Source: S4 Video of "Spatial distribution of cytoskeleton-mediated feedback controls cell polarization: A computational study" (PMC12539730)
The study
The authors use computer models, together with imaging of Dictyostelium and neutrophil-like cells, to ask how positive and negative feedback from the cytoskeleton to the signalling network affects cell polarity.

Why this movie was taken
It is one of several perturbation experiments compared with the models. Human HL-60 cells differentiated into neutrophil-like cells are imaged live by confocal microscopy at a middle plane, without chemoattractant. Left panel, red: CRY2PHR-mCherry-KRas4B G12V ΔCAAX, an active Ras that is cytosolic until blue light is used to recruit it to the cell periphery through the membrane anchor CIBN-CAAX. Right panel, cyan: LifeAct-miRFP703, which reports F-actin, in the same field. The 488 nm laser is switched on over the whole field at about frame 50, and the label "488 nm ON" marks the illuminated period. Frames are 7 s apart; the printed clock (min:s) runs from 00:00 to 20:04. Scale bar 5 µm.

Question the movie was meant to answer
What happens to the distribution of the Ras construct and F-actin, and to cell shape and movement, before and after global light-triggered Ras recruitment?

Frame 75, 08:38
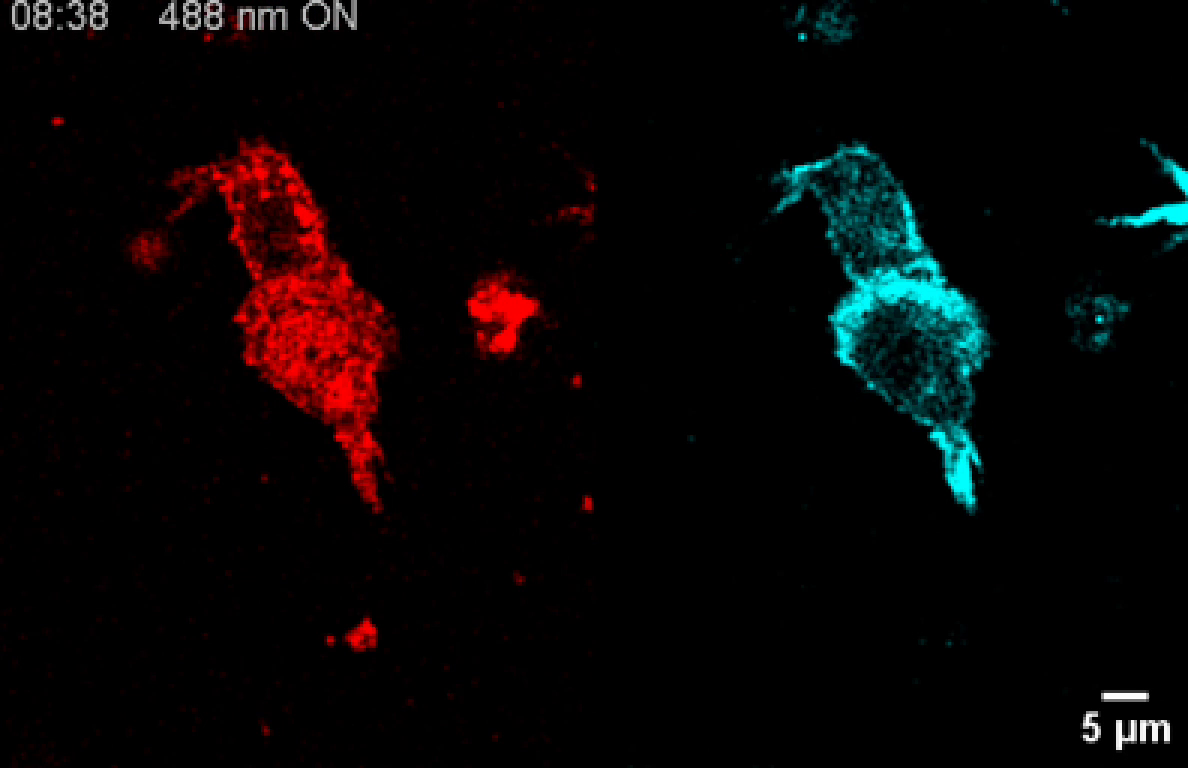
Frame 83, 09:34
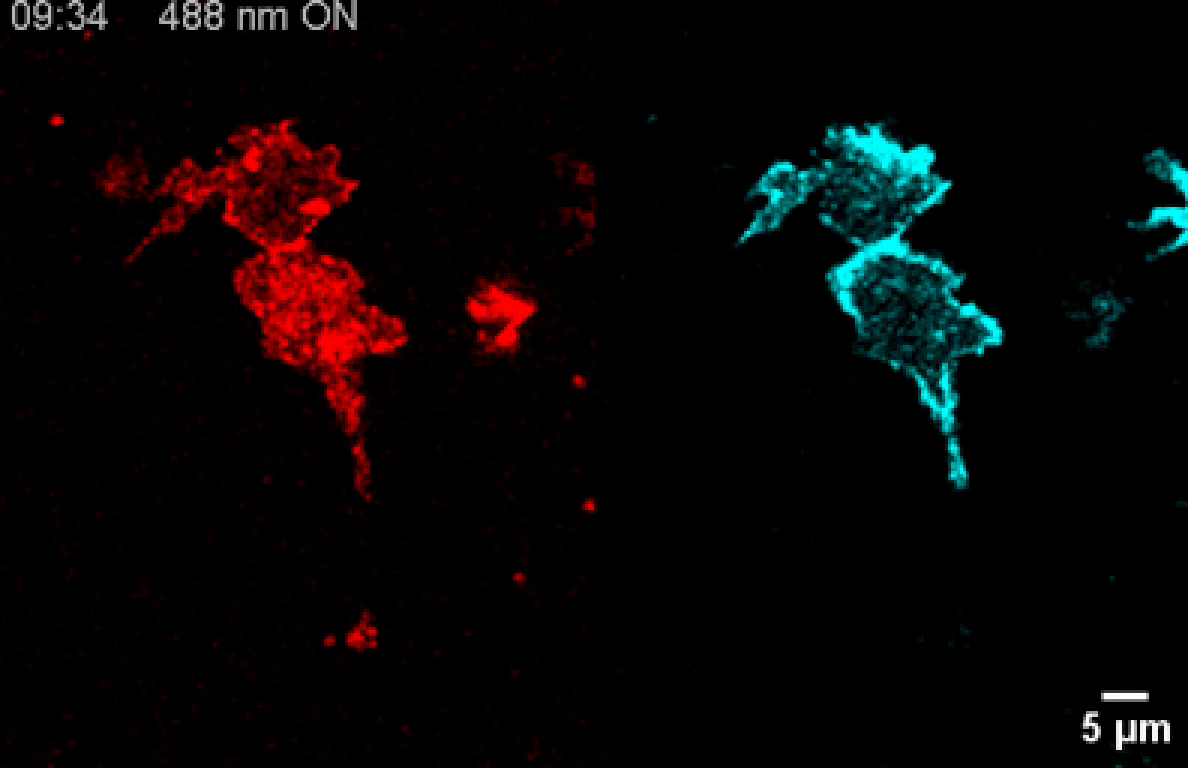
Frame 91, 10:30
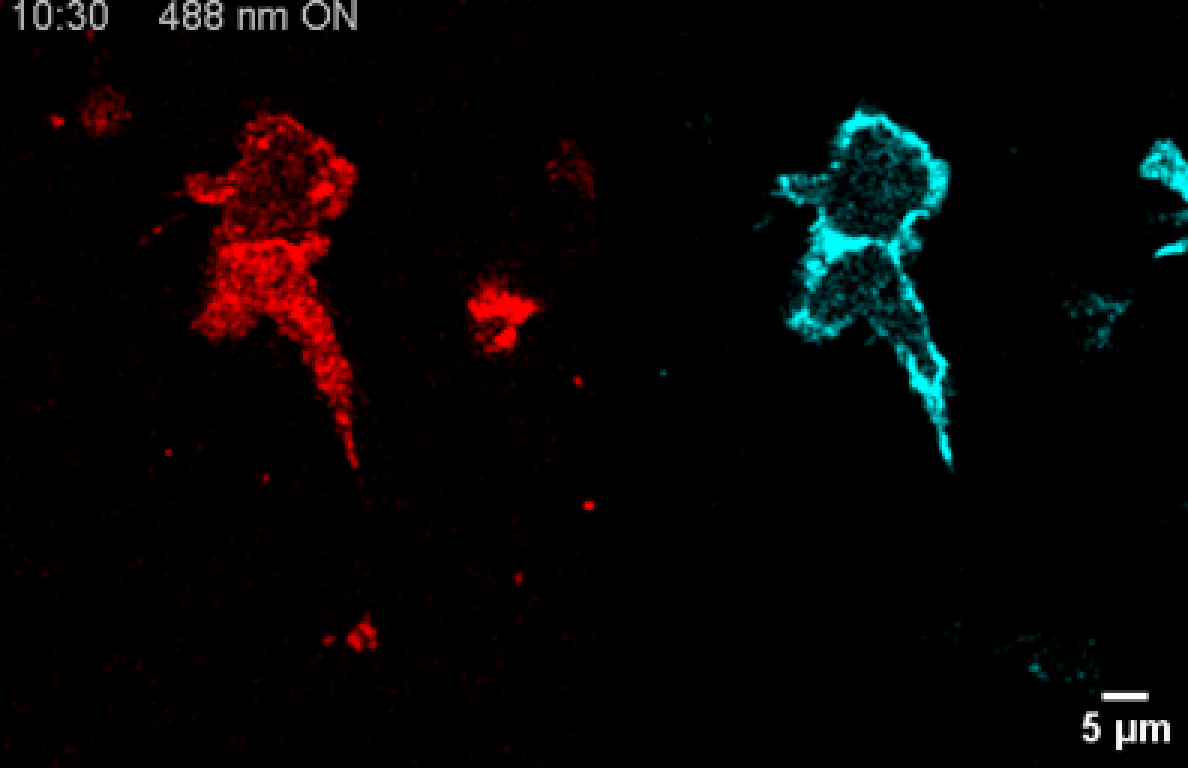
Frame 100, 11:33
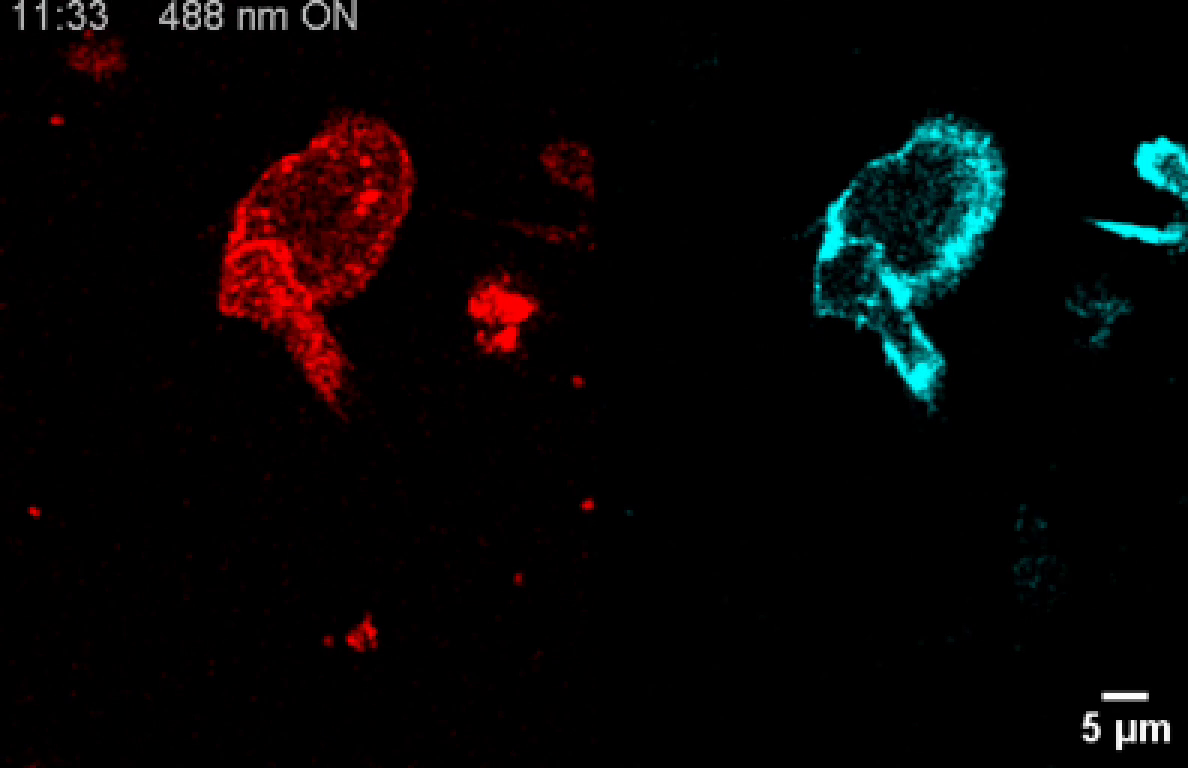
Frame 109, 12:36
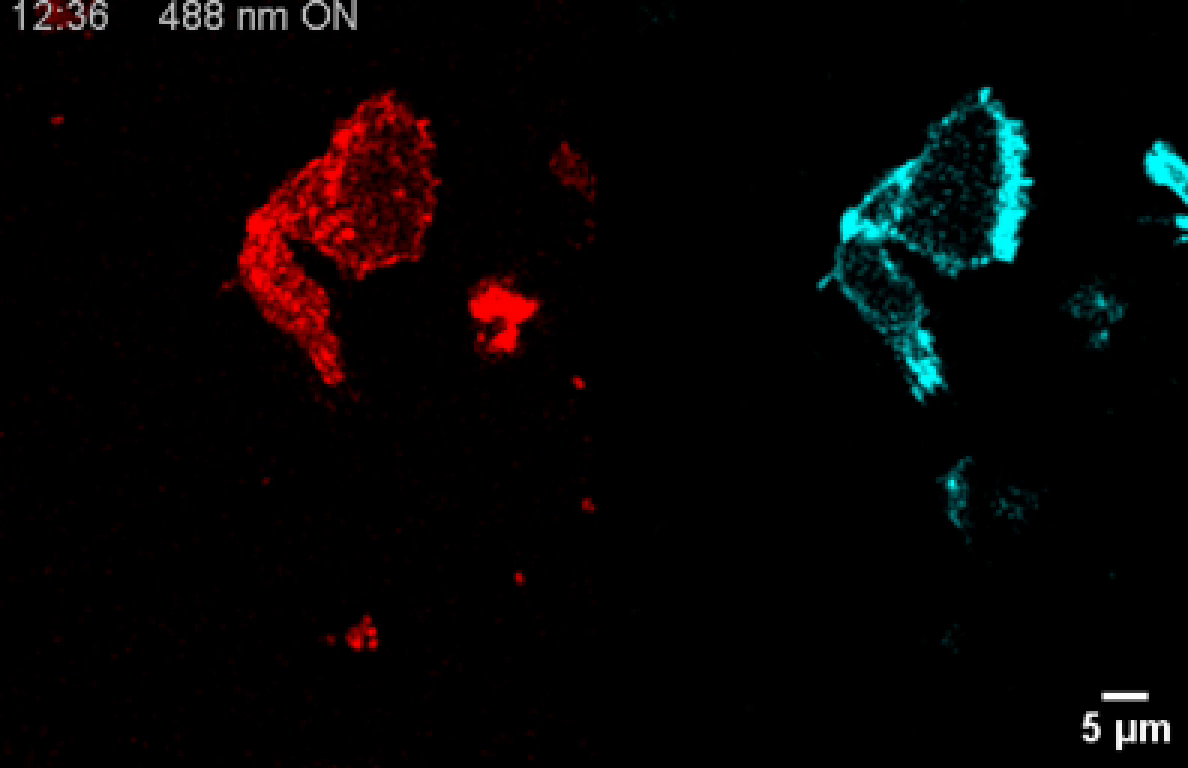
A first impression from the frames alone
LifeAct rises through the body each time a front is lost, before new fronts form. At about 08:52, 13:53 and 19:43 the cell loses a front, and LifeAct in its body rises several-fold while the Ras construct there stays level. New protrusions follow. No comparable rise was noted before light. A pool of actin or LifeAct released by one front, or cortex assembled above and below the plane, could couple front collapse to initiation of the next front. The source is inferred.

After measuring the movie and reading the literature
Actin brightens inside a white-cell-like body between fronts
In one neutrophil-like cell, actin label brightened inside the body three times after light, but only two of the four clear front losses that were measured had such a rise and weaker rises also came before light, so the brightening is real while the idea that one front feeds the next is untested and poorly supported.

What could not be tested comes first. No z-stack, inert cytosolic marker or G-actin marker exists, so the source of the signal and any causal link from one front to the next are untested. Everything concerns one recruited cell in one movie.

What is seen: LifeAct in the body rises at 3 of 3 named times. In a tracked disc it goes from 28 to 163 by frame 77, 14 to 84 by frame 119, and 36 to nearly 90 around frame 170, falling back within about a minute, while Ras stays flat or dips. Even the darkest part of the body rises. The true plane jump at frame 133 raises both channels and dims debris, unlike the first two events. The third is less secure, because the neighbouring cell also brightens.

The coupling to front loss is not general: 2 of 4 measured clear losses carry a rise. The right front halves at frames 111-115 with the body dark, and the body brightens only as that front regrows; one lobe of the two-front stage vanishes at frames 149-163 without a rise. In the second event new protrusions are already present, and in the third the next front grows at the same time. Two weaker, roughly twofold rises precede light, and one cell in S6 shows a similar rise before drug, though it was shrinking. The post-light peaks are larger than any before light; whether Ras causes this is unknown.

The best reading, inferred, is actin sheets or waves crossing above or below the section as the cell turns. Movement of the excess is clear in 1 of 3 events, moderate in one and weak in one; in the clear case the patch merges into the next front. Dorsal travelling sheets are established in HL-60 cells. Against it: the first patch appears mid-body rather than travelling from the old front, a small even rise comes first, and Ras does not increase. A central F-actin build-up is a serious rival: dendritic cells show increased central LifeAct on lamellipodium retraction. A soluble released pool fits poorly with a banded excess lasting tens of seconds, compared with the even fill after latrunculin.

The source paper's text passages and Fig 7, the figure for this experiment, neither mention nor plot body LifeAct. What is left as new is small: an inconsistent instance of known actin behaviour in one unconfined opto-Ras cell.

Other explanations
1) Central F-actin build-up competing with lamellipodia, as in confined dendritic cells (about 24%). For: rise as the front falls in A and C; Ras flat; patch first appears mid-body in A; cell-cell contact in A and B. Against: 2 of 4 front losses without a rise; the A patch moves to the edge; cells unconfined.
2) Released actin or LifeAct pool feeding the next front (first reader; about 8%). For: early even rise at f74-75, flat box totals, C front fall preceding the rise. Against: banded excess lasting 30-60 s; 2 of 4 losses without a rise; B front regrowing during the rise. No test of the causal step exists.
3) Focus or cell-height change (about 7%, mainly C). For: lower cell brightens in C. Against: Ras flat; true jump at f133 raises both channels; debris steady in A and B.
4) Overlap by the lower cell (about 3%). Against: its Ras is about threefold brighter and red does not rise.

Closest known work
Nearest: PMC12307229 (opened): in dendritic cells in pillar mazes, lamellipodium retractions were accompanied by increased LifeAct at a central pool, with negative correlation between protrusion and central actin and suggested competition. Same: body LifeAct up as a front falls. Differs: confined dendritic cells, DOCK8/Cdc42 dependence, consistent statistics.
PMC5614560 (opened): HL-60 lattice light-sheet imaging; sheets travel over the dorsal surface front to back or side to side, pseudopods increase on turning; it also describes ventral WAVE waves from the cell body outward (Weiner 2007, not opened). Same cell type; 3D, no opto-Ras.
PMC6705860 (opened): microglia dorsal actin waves, about 2.5 um/min (0.04 um/s, about four times slower than event A), front to core, period about 2 min.
PMC10332813 (actin-wave review) and PMC4900667 (membrane tension): seen in search only.
LEFT AS NEW: only that such body rises occur in one unconfined opto-KRas HL-60 cell, with Ras flat, inconsistently linked to front loss.

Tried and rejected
Watershed separation of touching cells failed after f73 and was replaced by hand-tracked discs, darkest-disc minima and line kymographs. The lower-cell spike at f118 is a tracking-keyframe jump and was ignored. A total-LifeAct conservation test was rejected (255 clipping, one plane). Smoothed-maximum tracking worked only partly: in B and C it locked on to the rim. Cross-correlation was not done: three events in one cell in contact with another are too few. The scale bar was not found by script, so speeds use an estimate by eye. Rings at the right front (f115-118) were not pursued.

